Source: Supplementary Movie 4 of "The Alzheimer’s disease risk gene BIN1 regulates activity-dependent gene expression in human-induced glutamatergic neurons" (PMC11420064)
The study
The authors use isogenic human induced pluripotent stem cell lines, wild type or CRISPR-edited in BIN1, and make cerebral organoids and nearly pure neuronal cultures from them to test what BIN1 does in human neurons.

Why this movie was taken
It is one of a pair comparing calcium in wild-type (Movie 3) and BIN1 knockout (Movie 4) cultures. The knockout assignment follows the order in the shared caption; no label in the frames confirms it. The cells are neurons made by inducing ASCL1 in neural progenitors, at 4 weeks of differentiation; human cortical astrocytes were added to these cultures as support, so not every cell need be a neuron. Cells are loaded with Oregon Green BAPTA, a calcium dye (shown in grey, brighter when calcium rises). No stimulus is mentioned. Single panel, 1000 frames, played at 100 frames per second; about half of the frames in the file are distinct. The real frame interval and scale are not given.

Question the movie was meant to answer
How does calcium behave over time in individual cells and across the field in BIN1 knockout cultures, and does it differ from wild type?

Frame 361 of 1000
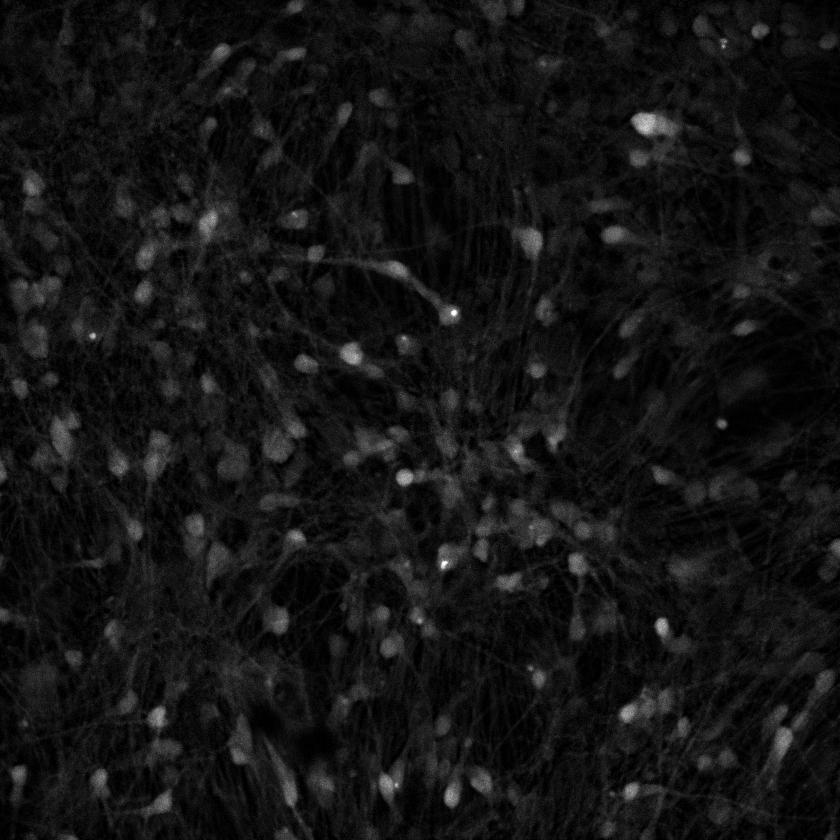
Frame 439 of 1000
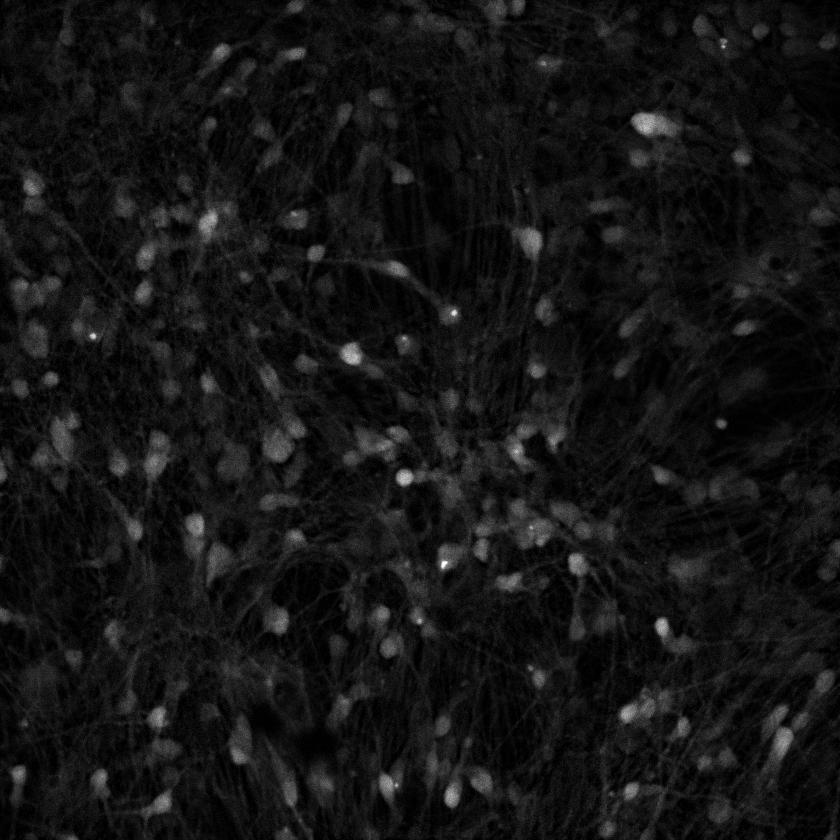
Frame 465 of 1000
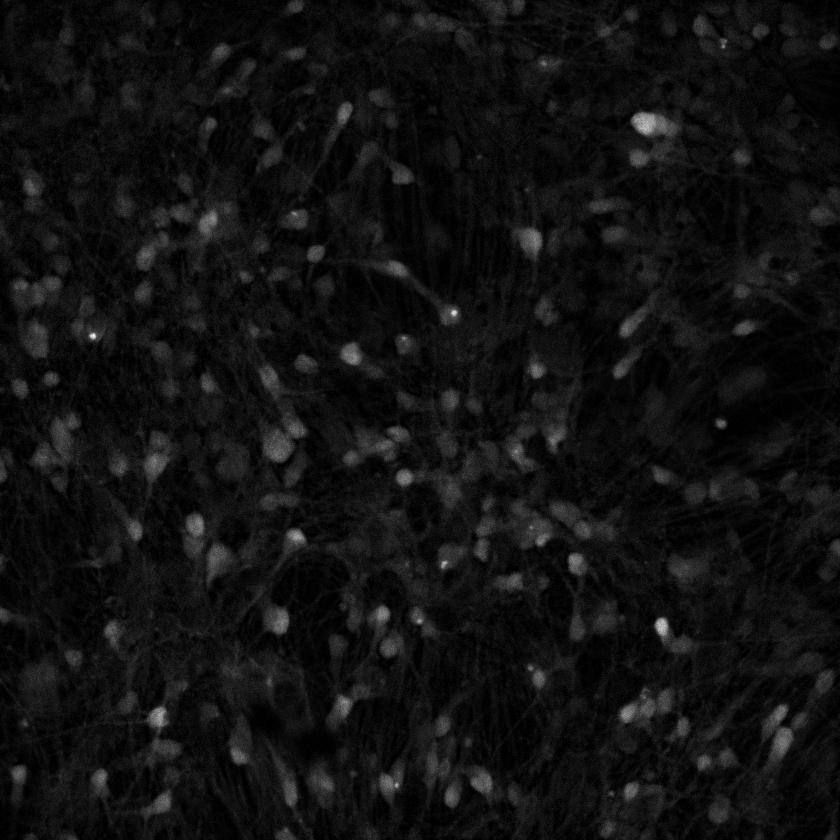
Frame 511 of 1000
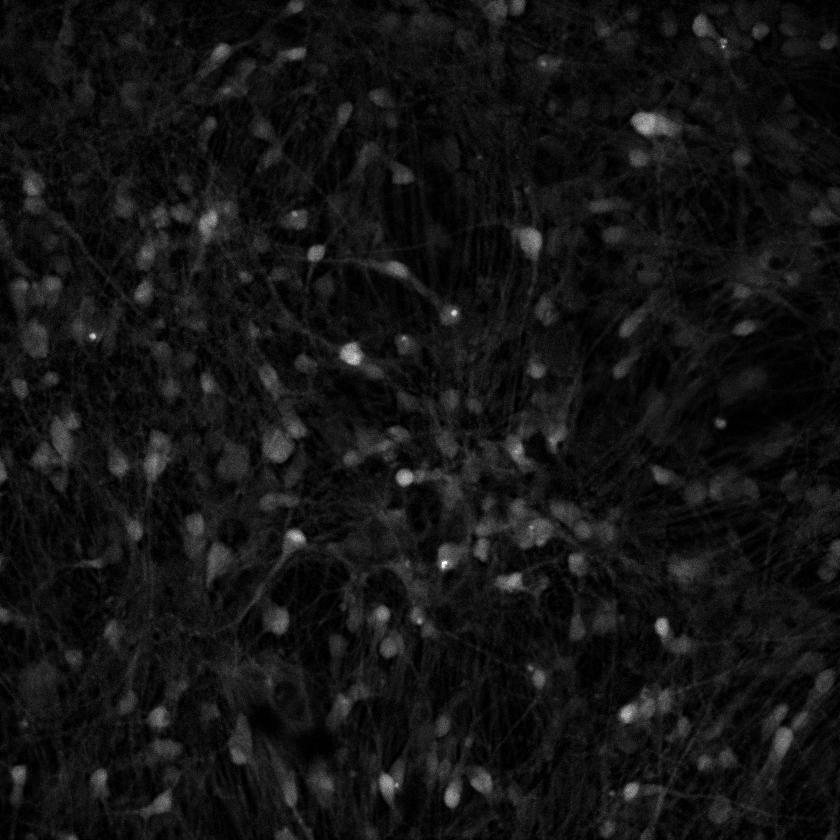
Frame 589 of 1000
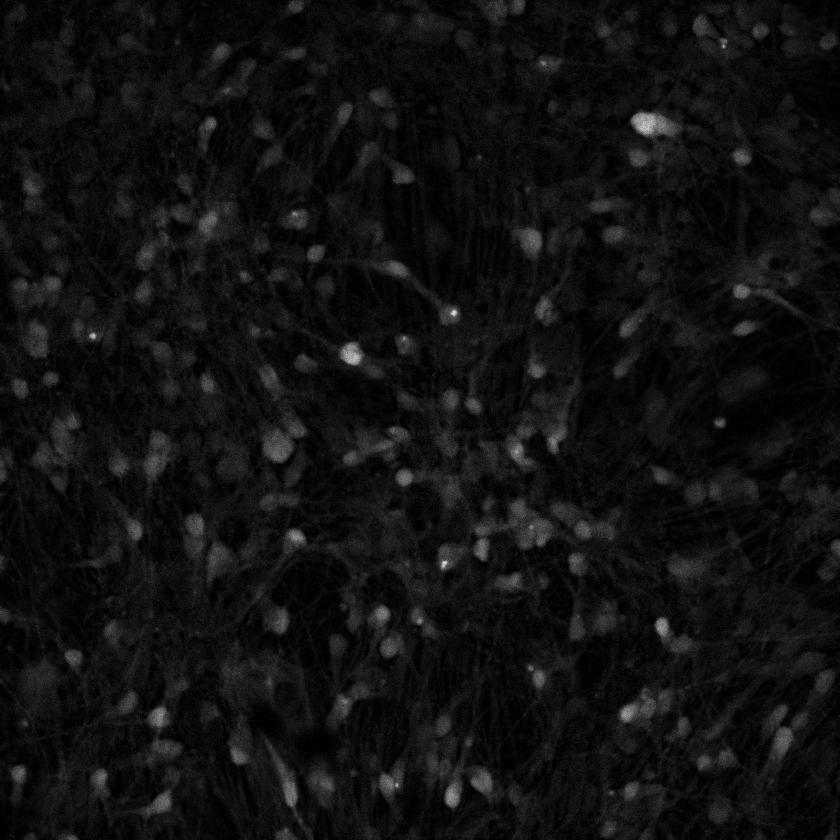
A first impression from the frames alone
One neuron slides from firing after the shared bursts to firing before them over four successive cycles. Its bouts are placed in the notes near 387, 448-452, 511 and 563-576. The shared bursts begin near 357, 430, 505 and 589. Its position therefore moves steadily from about 30 frames after onset, to about 20, to about 6, to roughly 13-26 before the next onset. Its own spacing is about 60-65 frames, shorter than the network's 73-84 here. A steady drift is what an intrinsic oscillator running faster than the network, and only weakly coupled to it, would give. A fixed synaptic relay would not drift. The late bout near 609-615 and the return to onset firing near 662-668 would then be phase resets. The notes called these delays variable; the ordered drift was not described. Times mix peaks and brackets, so single lags are uncertain by several frames, and the pattern is weaker outside this stretch.

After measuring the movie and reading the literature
Neuron's drift against shared bursts matches chance
One neuron in the culture does go from lighting up after the shared calcium bursts to lighting up before them over four cycles, but putting its own firing intervals in random order gives a slide at least that large about 60% of the time, because it simply fires more often than the network.

First, what cannot be tested: whether the cell is intrinsically driven. That needs glutamate receptor block, and no blocked movie of these cells is available. The tests of order that could be run came out against the finding's interpretation.

The behaviour itself is real. The neuron's soma and processes brighten together in 15 calcium events, with no movement or saturation to explain them. In one stretch of four events its onsets fall 18 and 9 frames after the shared burst, then 2 and 25 frames before it. The reader's order is right; the early lags were overstated.

The order carries no extra information. The cell fires every 63 frames on average and the network every 83, so it must tend to advance. Its own intervals in random order give a slide at least as large in 61% of trials; circular shifts do so in 60%. Among 33 off-cycle cells in the field, 7 slide by 30 frames or more, against 6.1 expected. By the reader's own rule, phases no more ordered than shuffled ones, the drift fails.

The cell is also a poor clock: CV 0.27 against 0.15 for the network, and near-uniform phases. The three steady intervals are as tight as chance allows in 15% of shuffles.

Some results point the other way. Six of 11 bursts have a soma onset within eight frames, about twice the expectation (p=0.017 to 0.044), but windows of 5 and 12 frames are not significant. It followed 6 of 6 bursts that came late after its last event and 1 of 5 that came early. One bootstrap gave P=0.018 and another form 0.094; permuted intervals gave P=0.17 to 0.68 at every setting tried. I do not keep that claim.

No driver was found. The one apparent partner lies on this cell's own dendrite, and co-activity at its off-burst times is not above baseline. Cells outside the field stay possible.

The wild-type movie cannot decide a BIN1 effect: 0 of 11 eligible cells slide, but only 0.1 were expected. Movie 2 shows a single sparse neuron.

The source paper reports and plots out-of-burst firing and single-unit rasters, including a wild-type unit with its own rhythm, without tracking phase. Cells mixing intrinsic and synaptic bursts are known in cortical layer 6b. What remains is an accurate description of one faster, irregular cell passing through a slower rhythm.

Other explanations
1. Regular intrinsic oscillator, weakly coupled, with phase resets (the reader's view): ~15%. For: locally steady intervals; full-size events away from bursts; no recurrent off-burst partner found. Against: CV 0.27, uniform phases, slide no larger than shuffled; no blockers.
2. Capture only after recovery: the cell follows 6 of 6 bursts at least 52 frames after its last event and 1 of 5 sooner. Bootstrap null gave P=0.018 (at least six late responses) and 0.094 (all late respond). Against: with permuted intervals, all 12 combinations of window and threshold give P=0.17-0.68. Not supported; ~12%.
3. Driven by a small off-cycle subnetwork: ~15%. The apparent partner at (241,612), sharing 4 of 8 off-burst times, lies against this cell's own descending dendrite (event-triggered map), so it is not independent. Other cells share at most 3 of 8; co-active cells at its off-burst times average 6.1, versus 7.5 (SD 4.7) at any inter-burst time. Unseen cells outside the field, or too dim to detect, remain possible.
4. Neighbour light, motion, repeated frames: <3%.
5. Fixed relay from the shared burst as sole drive: excluded by lags from +50 to -35 frames.
6. Synaptic inhibition: unlikely (~5%), under 1.5% GABAergic cells, not tested directly.
7. Not a neuron: ~3%; branched neurites in the triggered map, but no label.

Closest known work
Nearest opened: PMC4908144, mouse cortical layer 6b slices: 25 of 30 burst-prone cells seemed purely intrinsic and 5 of 30 mixed intrinsic with synaptically driven bursts. Same: slow bursts, possibly mixed drive. Differs: patch clamp with blockers, slice.
PMC7198714 (opened), rodent spinal cultures: CNQX removes network bursts and leaves asynchronous intrinsic activity at about 34% of active channels. Differs: MEA, no drift followed.
PMC13317608 (opened), human iPSC cortical neurons: network calcium bursts every 15.8 s, abolished by CNQX+MK-801. Same time scale; no drifting cell in the passages read; argues that such calcium bursts need synapses.
PMC11420064 (source, opened): out-of-burst activity, no phase tracking.
PMC1420316, PMC6761148: seen in searches 16 and 21, not opened.
Left as new: only the description of one cell's lags over four cycles.

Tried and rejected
Ordered drift beyond chance (three nulls). Unusual regularity of the stretch (P=0.15). Recovery-gated capture (12 of 12 settings not significant). A partner at (241,612): on the cell's own dendrite. Off-burst co-activity: none above baseline. Fixed relay, motion, saturation, repeats, neighbour light. Knockout-specific drift: not testable, since WT expectation is 0.1 cells.

